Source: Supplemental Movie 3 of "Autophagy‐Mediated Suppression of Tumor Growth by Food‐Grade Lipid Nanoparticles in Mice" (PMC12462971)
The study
The authors make nanoparticles from soybean oil and monoglyceride (FLNs), give them to cultured human colon cancer cells and to tumour-bearing mice, and test what the particles do inside cells, including to lipid droplets and autophagy.

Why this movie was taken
It follows autophagy in live cells during about the first 4 h of FLN treatment. Caco-2 cells stably carry mRFP-GFP-LC3 (lentivirus), a tandem tag on the autophagosome protein LC3. In general, GFP (green) is quenched in acid while mRFP (red) persists, so puncta with both colours (yellow) are read as autophagosomes and red-only puncta as autolysosomes. Single confocal view, both channels overlaid. The printed clock runs from 18:36:00 to 22:38:39, 91 frames, so about 2.7 min apart if evenly spaced. Scale bar 50 µm. The dose for this movie, and whether the first frame is the moment of FLN addition, are not stated.

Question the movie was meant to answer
Do the number and colour of LC3 puncta in the cells change over the hours of FLN treatment, and if so how?

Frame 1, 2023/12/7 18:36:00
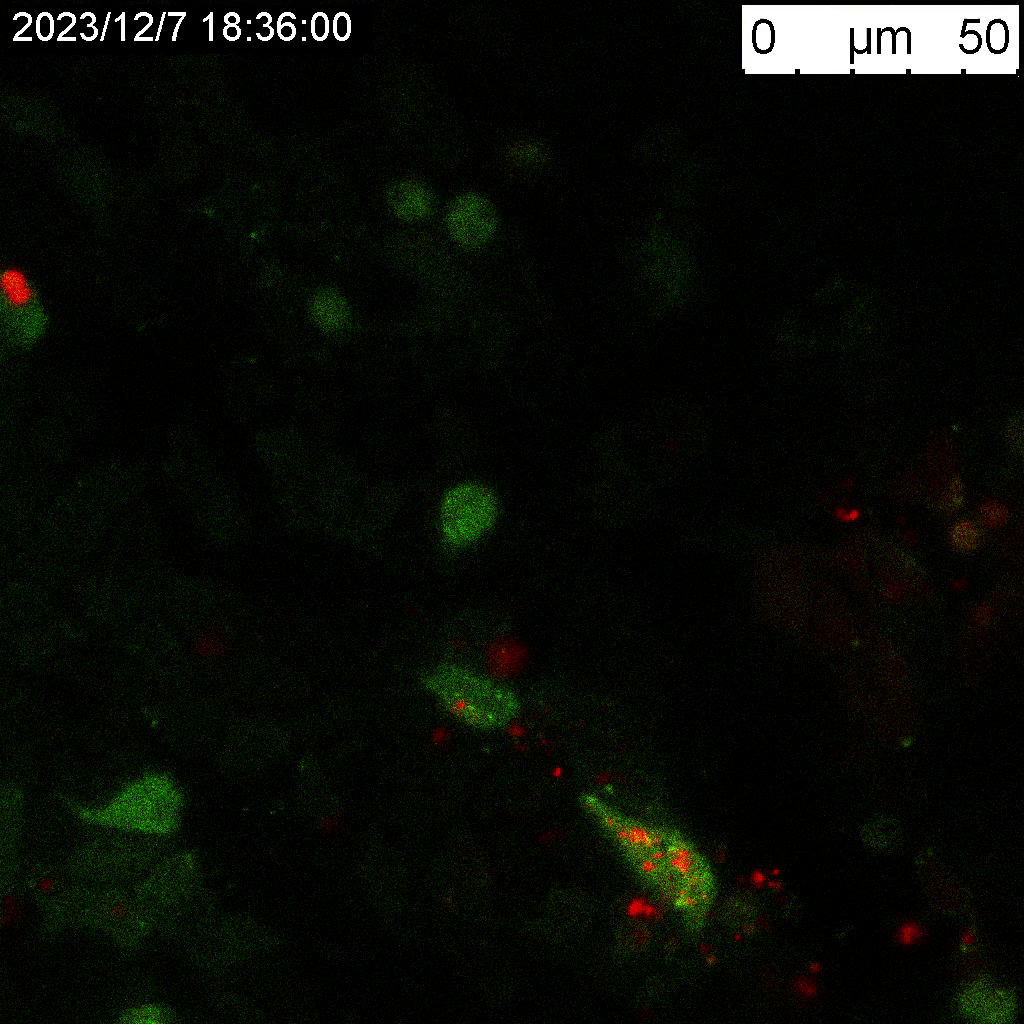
These Caco-2 cells report autophagy through LC3, which is normally spread through the cytosol and nucleus until it is lipidated and attached to a forming autophagosome. Autophagosomes should carry both mRFP and GFP; once they fuse with lysosomes, acid quenches GFP while mRFP survives, until the reporter is degraded. Puncta number therefore reflects the balance of formation and clearance, and their colour reflects acidification, although EGFP keeps some fluorescence near pH 6 (PMC4207750), so weakly acidic compartments can still look mixed. The experiment asks whether lipid nanoparticles shift either one.

At this first time point the cells differ widely. Most are barely visible, probably from low reporter expression or lying out of focus, while a few hold bright, diffuse GFP with almost no puncta, as expected for mostly unrecruited LC3. One elongated cell already contains clusters of mRFP-dominant puncta plus a few with both signals, and its smaller neighbour has a few of each, so acidic LC3 compartments exist from the start. This could be basal autophagy or an early response, since the time of FLN addition is unknown. Other mRFP-only bodies, some several micrometres across, lie outside the bright cells, perhaps in dim cells or in debris. The bright diffuse cells show mainly GFP although the tag carries both fluorophores, whereas a group of flat cells well beyond the elongated cell shows a hazy mRFP-channel signal stronger than GFP, perhaps autofluorescence or partly degraded reporter. Baseline colour therefore differs between cells and is best compared over time within one cell.

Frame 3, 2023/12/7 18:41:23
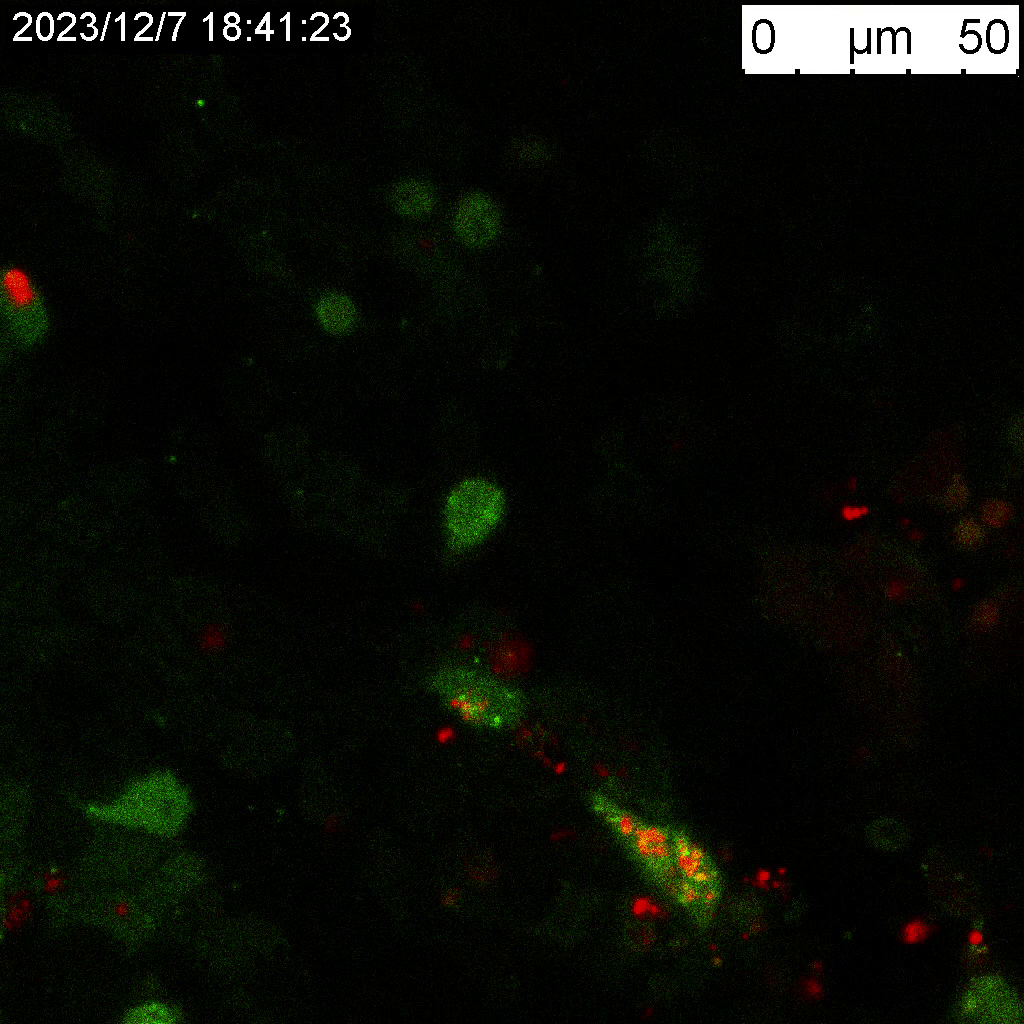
The two cells with active LC3 compartments are rearranging them, while the brightly diffuse cells still recruit almost no LC3. In the elongated cell, mRFP-dominant puncta gather into two larger clusters over about 5 min, with some spots carrying both signals among them. That pace fits vesicles being carried together along microtubules, where autophagosomes and lysosomes can meet and fuse, but single fusions cannot be resolved here.

Its smaller neighbour goes from a couple of mRFP puncta to a small group, stepwise across the interval, alongside GFP-positive spots. In other cells an autophagosome forms within roughly 5 to 10 min, so new formation is possible. However, mRFP bodies elsewhere in the field also sharpen or appear, so a slight focus change probably contributes to both increases. No cell shows a clear loss or gain of GFP within its puncta, so there is no evidence yet for a shift in acidification.

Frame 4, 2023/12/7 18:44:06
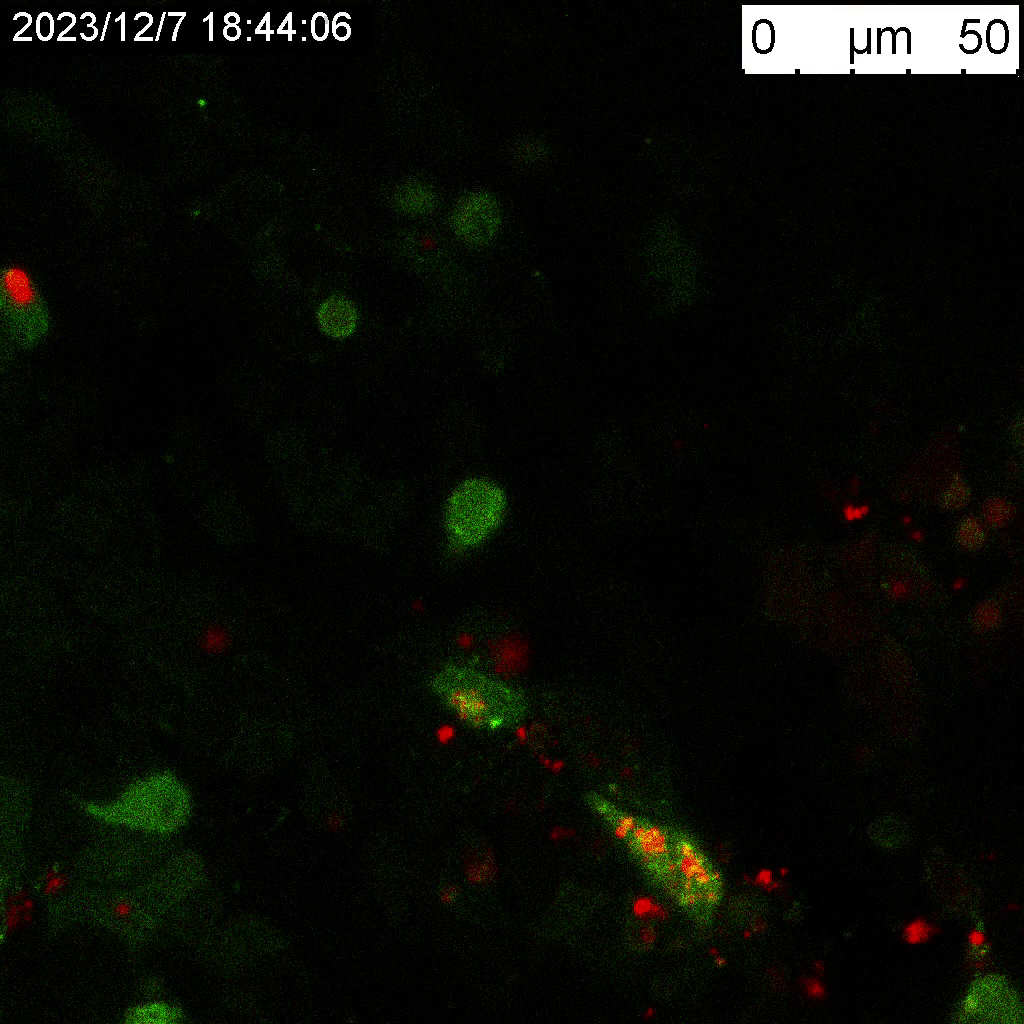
The two active cells keep their LC3 compartments clustered while reshuffling the vesicles inside them. In the elongated cell, the two main mRFP-rich clusters persist and a smaller group toward its narrow end becomes more distinct, with mRFP and GFP more intermixed. Probably short vesicle movements bring autophagosomes and acidic autolysosomes together, though overlap within the optical section would look the same.

The smaller neighbour's puncta draw into a tighter, more mixed patch, while a GFP-dominant spot at its edge stays in place and brightens. That spot is probably an unacidified LC3 structure still recruiting LC3, or several autophagosomes gathering; a reporter aggregate or slight focus change is also possible. Large mRFP bodies outside these cells hardly move, so field drift does not explain the rearrangement. The brightly diffuse cells still form almost no puncta. The added GFP overlap is too small and brief to show that acidification is failing.

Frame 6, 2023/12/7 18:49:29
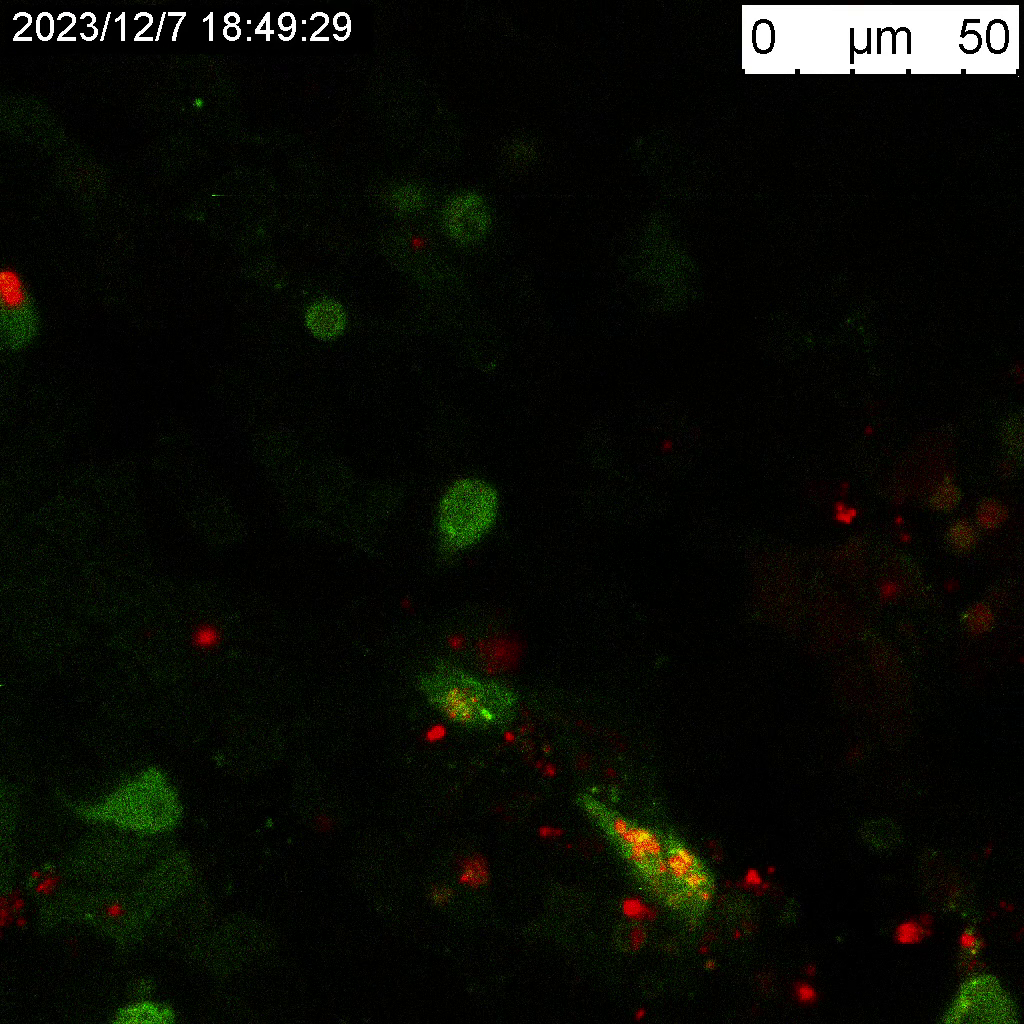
The elongated cell packs its LC3 vesicles more tightly, while their acidity does not visibly change. The group near its narrow end closes up with the neighbouring cluster, and the clustered area and both signals rise together by about 5% over two successive frames, leaving the GFP-to-mRFP ratio where it was. Vesicles gathering into one place would do this. A better-focused section would look the same, and mRFP bodies outside this cell also sharpen, so the gain is neither clear new formation nor a sign of failing acidification.

In the smaller neighbour, the GFP-dominant spot persists, moves 1–2 µm inward from the cell edge and becomes a short rod 2–3 µm long. That is long for one typical autophagosome, so it may be several unacidified vesicles in a row or a reporter aggregate. It has gained no obvious mRFP signal.

A few faint GFP puncta lie just beyond the elongated cell's narrow tip, probably in a dim neighbour. The brightly diffuse cells still recruit almost no LC3, so the response remains confined to a few cells.

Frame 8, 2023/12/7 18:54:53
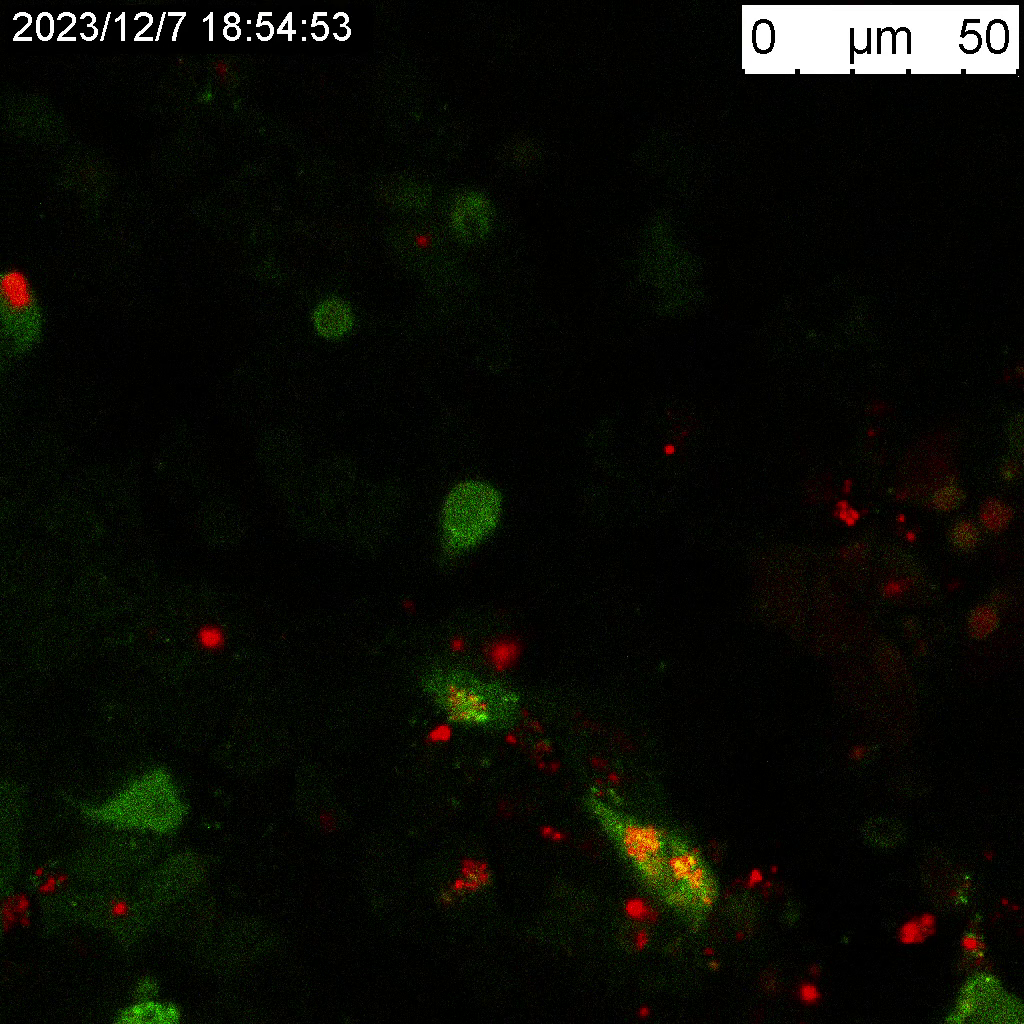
The smaller active cell brings its GFP-dominant rod up against its mixed LC3 patch. Within about 3 min the rod resolves into two spots in a row beside the patch, and by the end a GFP-rich bar abuts the patch's edge. This favours a few unacidified autophagosomes carried toward acidic autolysosomes, although a flexible reporter aggregate being moved would look similar. GFP has not been quenched, so the vesicles have probably docked at most, without yet acidifying.

The elongated cell condenses its vesicles into two compact clusters, as the small mRFP-rich group on the narrow-end side joins its neighbour. Both signals still overlap and GFP does not rise relative to mRFP, so nothing points to impaired acidification.

Several mRFP bodies elsewhere now resolve into groups of small puncta, probably because focus shifted. At least some are therefore likely autolysosome clusters in dim cells. The brightly diffuse cells still show little recruitment.

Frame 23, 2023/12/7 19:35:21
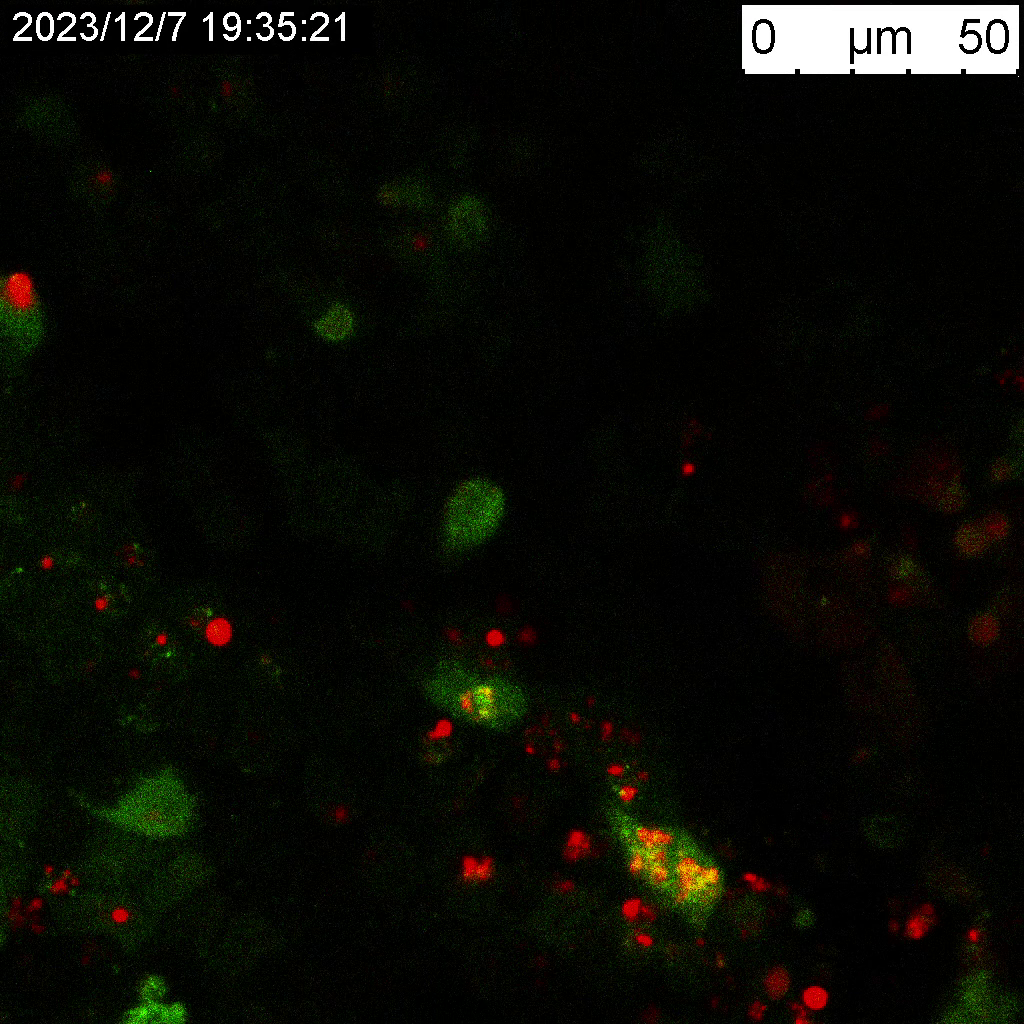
The active cells are merging many small LC3 vesicles into fewer, coarser compartments that still carry much GFP. Over 40 min, the smaller cell's fine speckled patch becomes a few large lumps, mostly with both signals plus an mRFP-rich one. The elongated cell loosens its two tight clusters into coarse mixed lumps across a broader cell body, and its narrow end shortens. Fusion or tight docking would do this; persistent GFP at an unchanged ratio to mRFP suggests fresh autophagosomes keep joining, or that acidification lags delivery.

Recruitment no longer looks confined to those cells. Dim cells near the isolated mRFP sphere show GFP and mRFP puncta from about 19:00, with no consistent order: in one cell a GFP dot precedes the mRFP body, in another mRFP shows first, and a third keeps a GFP clump with almost no mRFP. So formation followed by acidification cannot be read from the sequence. The mRFP bodies there grow from haze to sharp spots, so a focus shift probably contributes. Beyond the elongated cell's tip, separate GFP puncta become fewer beside enlarging mRFP bodies, which quenching could explain. The brightly diffuse cells still form almost no puncta, though the tailed one shows a first faint mRFP patch by 19:30.

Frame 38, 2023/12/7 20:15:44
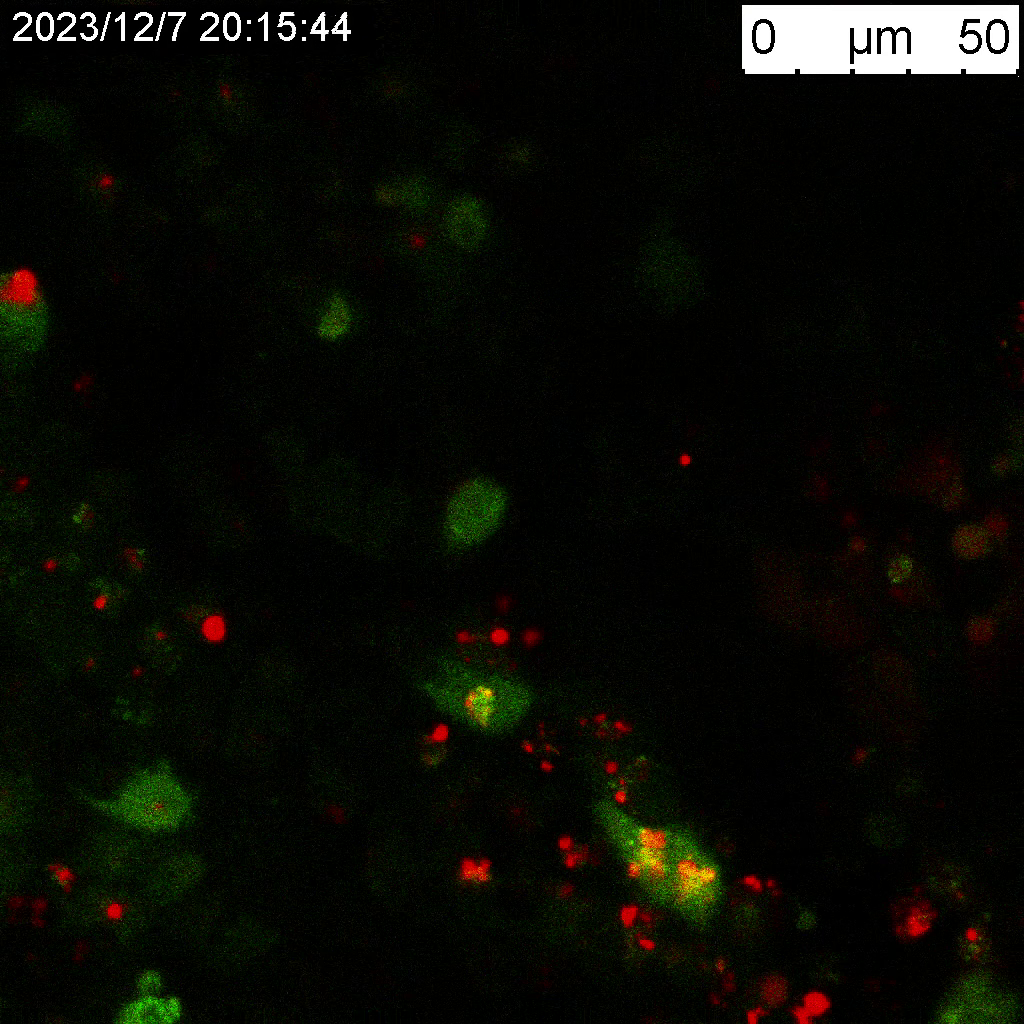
The two active cells now hold their LC3 compartments as a stable mixed pool. The elongated cell gathers its scattered lumps back into two main clusters and re-extends its narrow end, then changes little over the last 20 min. The smaller cell's patch stays compact, with its mRFP-rich part less separate. This reversal shows that much of the earlier coarsening was reversible clustering rather than fusion alone. GFP persists beside mRFP in both cells, so supply and quenching may be balanced, or acidification partly blocked.

Elsewhere the puncta give no clear sign of quenching. In dim cells near the isolated mRFP sphere, GFP puncta fall by about a third by 19:49, but mRFP puncta fall at least as much over the same minutes and then partly return, which fits a changed section better than acid loss of GFP. A body beyond the elongated cell's tip does lose its GFP-positive edge while keeping mRFP, a single case that quenching or a departing GFP vesicle could explain. Small mixed puncta become clearer around mRFP bodies in dim cells on the far side of the elongated cell, suggesting new recruitment there. The tailed diffuse cell now shows one distinct mRFP spot, the first clear LC3 compartment in a cell that had stayed smooth, while the oval cell still has none.

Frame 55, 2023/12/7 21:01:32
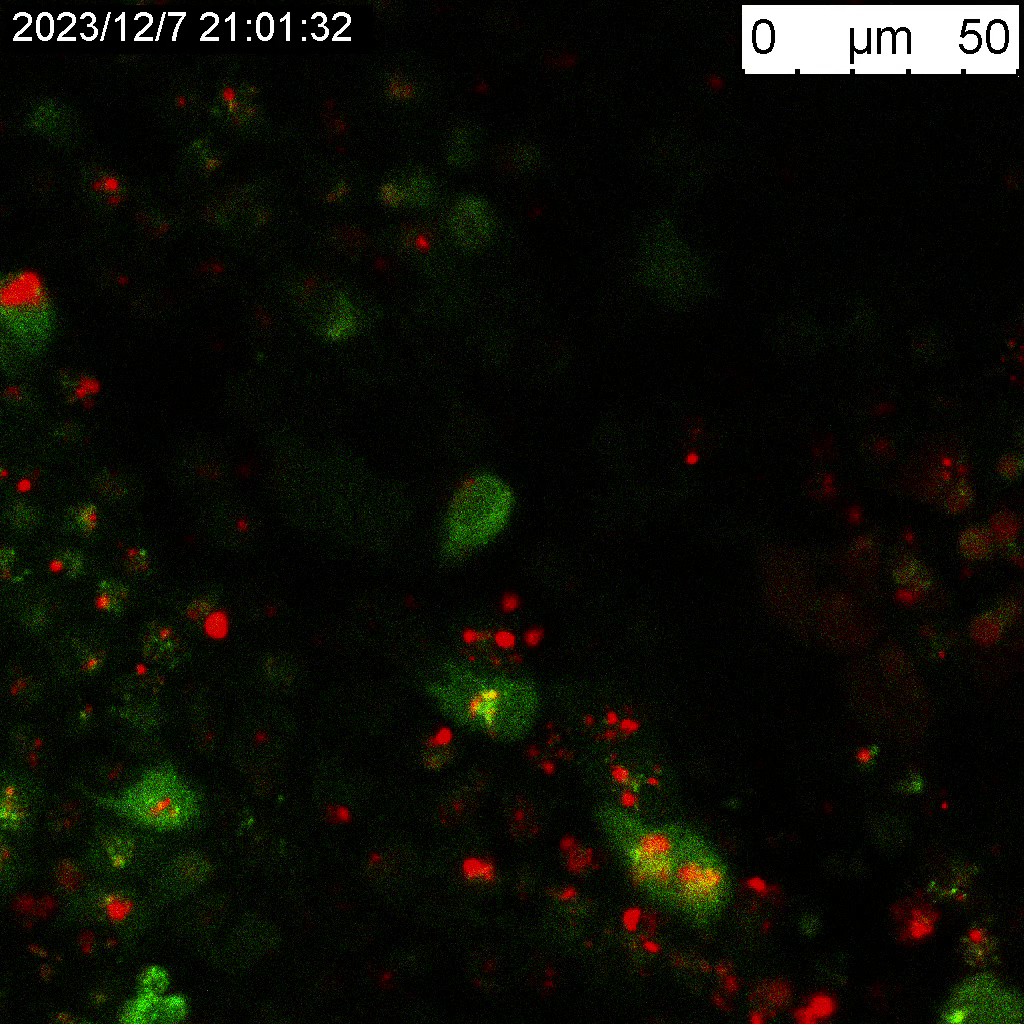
More of the Caco-2 cells now show LC3 compartments. Dim cells around the isolated mRFP sphere and in the upper part of the colony gain mRFP-only and mixed puncta at a rising pace: mRFP puncta outside the two early cells go from about 120 to 170 by 20:42 and to 230 by 21:01, and the share that also carry GFP rises from about a quarter to a third. Formation may be outpacing clearance, with some vesicles not yet acidified. A changing section surely contributes, because a bright upper cell blurs as its neighbours' puncta sharpen. In the tailed, brightly diffuse cell a single faint spot becomes a short mRFP-rich streak with some GFP overlap, probably a few autolysosomes; its outline broadens as well, so its section may also be changing. The oval diffuse cell still forms almost no puncta beyond a faint mRFP spot at its edge.

The two active cells no longer look alike. The elongated cell shows compact mRFP-rich lumps several micrometres across beside a hazier mixed zone, while its overall GFP-to-mRFP balance hardly changes, so acidic vesicles are probably being sorted from mixed ones rather than the pool being quenched. Its edges also begin to soften, which weakens even that reading. The smaller cell keeps branching, GFP-bright arms with mRFP along one edge, so unacidified LC3 still persists there.

